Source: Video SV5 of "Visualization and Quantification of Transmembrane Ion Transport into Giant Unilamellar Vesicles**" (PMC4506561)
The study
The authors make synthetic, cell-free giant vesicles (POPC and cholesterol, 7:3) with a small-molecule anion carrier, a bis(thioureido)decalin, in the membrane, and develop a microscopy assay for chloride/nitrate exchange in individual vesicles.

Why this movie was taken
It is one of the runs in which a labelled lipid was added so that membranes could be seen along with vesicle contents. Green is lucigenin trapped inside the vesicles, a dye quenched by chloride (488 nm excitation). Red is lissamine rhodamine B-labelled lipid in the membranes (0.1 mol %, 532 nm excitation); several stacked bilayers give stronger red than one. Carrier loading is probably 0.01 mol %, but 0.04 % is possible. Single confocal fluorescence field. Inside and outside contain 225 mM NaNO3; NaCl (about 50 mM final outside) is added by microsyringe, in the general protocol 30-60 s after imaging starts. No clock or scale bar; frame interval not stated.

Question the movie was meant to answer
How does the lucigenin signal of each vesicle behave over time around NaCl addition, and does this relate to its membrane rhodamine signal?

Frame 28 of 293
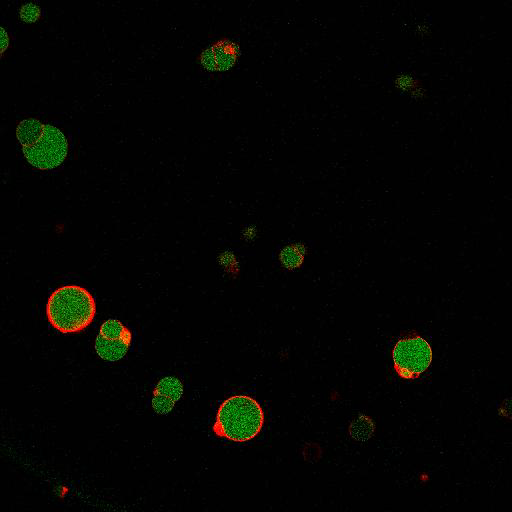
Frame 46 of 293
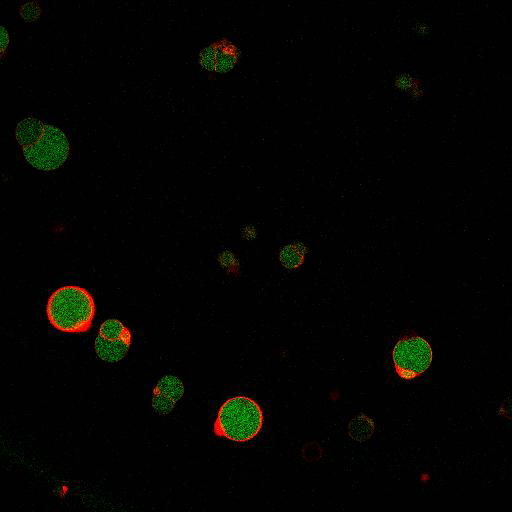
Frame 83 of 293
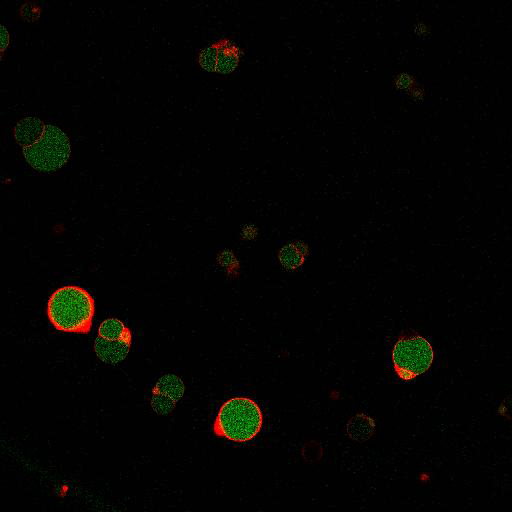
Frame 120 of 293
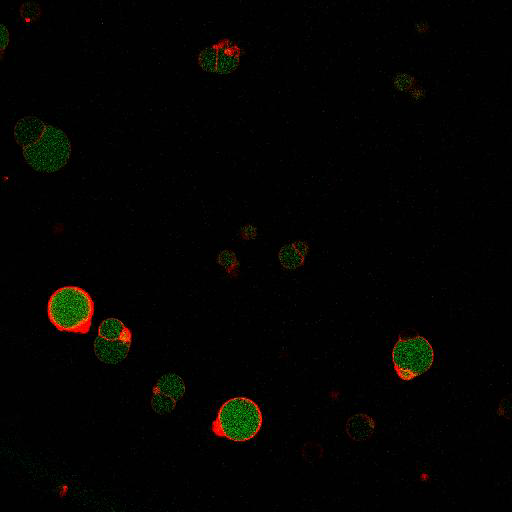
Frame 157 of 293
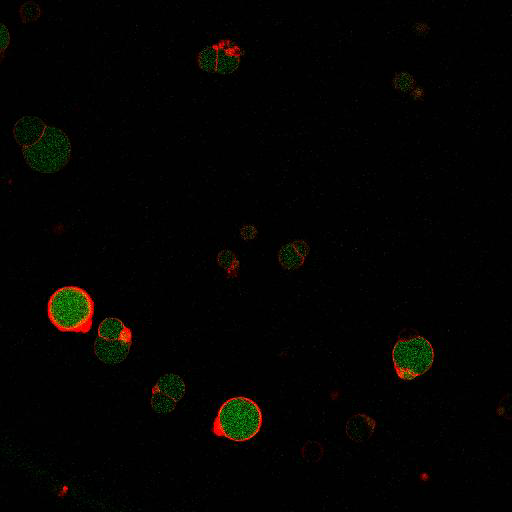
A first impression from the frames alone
Thin-rimmed vesicles regain nearly their original size while fading, but thick-rimmed vesicles stay contracted. Seen: after the contraction around frames 12-19, the two-lobed and two-compartment vesicles and the right-hand vesicle widen again slowly. By about frames 157-231 they look close to their frame 10 outlines, judged by eye. The thick-rimmed vesicles shrink late and stay smaller. Known: one-for-one chloride/nitrate exchange adds no net solute, so it cannot by itself reverse osmotic shrinkage. Inference: the more permeable vesicles may slowly gain net salt, through cation leak or cotransport of an anion with a cation or proton, or the outside NaCl may first overshoot near the syringe and then dilute. Slow return of the optical section toward the equator of the smaller vesicles is the main imaging alternative. Net salt gain would mean the carrier membrane is not a pure exchanger.

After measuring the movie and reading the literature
Salt-shocked vesicles shrink, then refill; thick-walled ones lag
After salt was added, 9 of 10 measured artificial vesicles or compartments shrank and partly refilled, while the two thickest-walled ones shrank much later; a passing local excess of salt would explain this, but the salt outside was never measured.

What decides the cause is missing, so that comes first. Nobody imaged the outside salt, there is no z-stack, and the one no-carrier movie lasts about 250 s after salt. That movie speaks against simple mixing: 6 of 7 vesicles show no growing back.

What is seen: I fitted outlines of 10 compartments with a brightness-corrected edge. Nine of 10 grow back after their minimum. Three large thin-rimmed ones return to 0.954-0.968 of starting radius; five small lobes only to 0.80-0.92. Of the two thick-rimmed vesicles, B shrinks late, to 0.943 at frame 108, and returns to 0.970. A sinks to 0.954 by frame 150 and stays. So the first reader is right about re-swelling and about A, and wrong about B. Measured from frames 1-2, thick and large thin vesicles end at the same relative size; measured from frames 10-12, A is 2-3% smaller.

The lag is clear for A and B only. The paper names C and D as double-bilayer, but their minima, frames 30 and 27, are close to the 18-26 of six unilamellar compartments. A late-shrinking, slow-fading vesicle also occurs in sd4 and sd7, without a measured lamellarity.

My best explanation, about 60%, is a temporary local excess of salt, with thick walls slowing water. In its favour, large vesicles end near 0.951, the ratio expected for 50 mM NaCl, with sugar assumed. A hardly takes up chloride yet ends with the others. A water-only model follows C and B, and A less well. Runs assigned to higher carrier recover no faster. In sd2 two vesicles fade without growing back.

Against it: in sd3 three slow-fading vesicles regain less than most fast ones, and the fastest-fading one regains most. Fig. S15, at the highest carrier loading, shows recovery within 80 s. These fit net salt entry too, at about 20%. Vesicles that fade slowly may also be thick-walled, so the two readings are confounded. Small lobes dip far more than large ones, and D's brightness does not match its apparent shrinkage, so slice position distorts those.

In print: Fig. S15 gives 21, 17, then 18 µm, so shrinkage with partial recovery is in the source, undiscussed. PMC10859933 re-inflates vesicles on purpose and cites a 2008 title on shrinkage and re-swelling. What is left is the late size change of two thick-walled vesicles in one field: expected physics and a modest new case. If the excess is real, rates calculated with 50 mM outside would be affected; that was not tested.

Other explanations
- Net salt entry through carrier-containing membranes, about 20%. For: sd2 (no carrier) shows no median recovery; in sd3 slow quenchers regain less; Fig. S15 (0.1% carrier) shows 17 -> 18 µm in only 80 s. Against: A ends like the quenched large vesicles (baseline uncertain by 2%); sd4 and sd5, assigned to higher carrier, show no faster recovery; sd2 is short, and 0.01% sd3 regains only 1.4% in about 180 s. Slow quenchers may simply be multilamellar, which also slows water; sd3 has no membrane label to check.
- Shift of the optical section, about 15% as the main cause, very likely a contributor for small lobes. For: deeper dips in 5 of 5 small lobes; D's radius implies 3.9x concentration but its brightness peaks at 1.18x; UL big implies 1.41x, peaks 1.21x (quenching already under way). Against: large vesicles show it, and the paper's printed diameters show it. The fixed-plane fit gave no stable plane height.
- Fading shifting the threshold, about 1%: threshold rescaled, and the edge moves outward while dye fades.
- Budding in thick vesicles: red bulges grow on A; effect on the green edge not measured.

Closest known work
- PMC4506561 (source, opened): nearest. S15 already has shrinkage with partial re-swelling by diameter, and the text has slower quenching in multilamellar vesicles. What remains new is the late size minimum of the two thickest vesicles, A and B.
- PMC10859933 (opened at passages): deliberate hypertonic/hypotonic cycles shrink and re-inflate POPC vesicles; no carrier or lamellarity series in the passages read. It cites Claessens et al. 2008, 'Osmotic shrinkage and reswelling of giant vesicles composed of dioleoylphosphatidylglycerol and cholesterol' (title only; not found in a check, not read).
- PMC5947650 (opened at passages): related anion carriers; no giant-vesicle sizes in the passages seen.
- PMC4197780 (abstract only): swell-burst cycles in hypotonic bath.

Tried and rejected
- First edge fits used wrong y positions, discarded; corrected in a check.
- Fixed-plane geometry regression: plane height unstable or undefined.
- Brightness as an independent volume check: rises less than r^-3 predicts in all 10 compartments (A and B nearly match, 1.06 against 1.08 and 1.10 against 1.13); inconclusive because of quenching.
- My earlier statement that slow-quenching sd3 vesicles regain as much as fast ones is withdrawn: on recalculation from a check they regain somewhat less.
- My earlier statement of a graded lag across 1, 2, 5 and 9 bilayers is withdrawn: C and D are within a few frames of unilamellar ones.
- No-carrier control: short, with vertical drift. First dose-test script failed, repeated in a check.
- No duplicate successive frames.

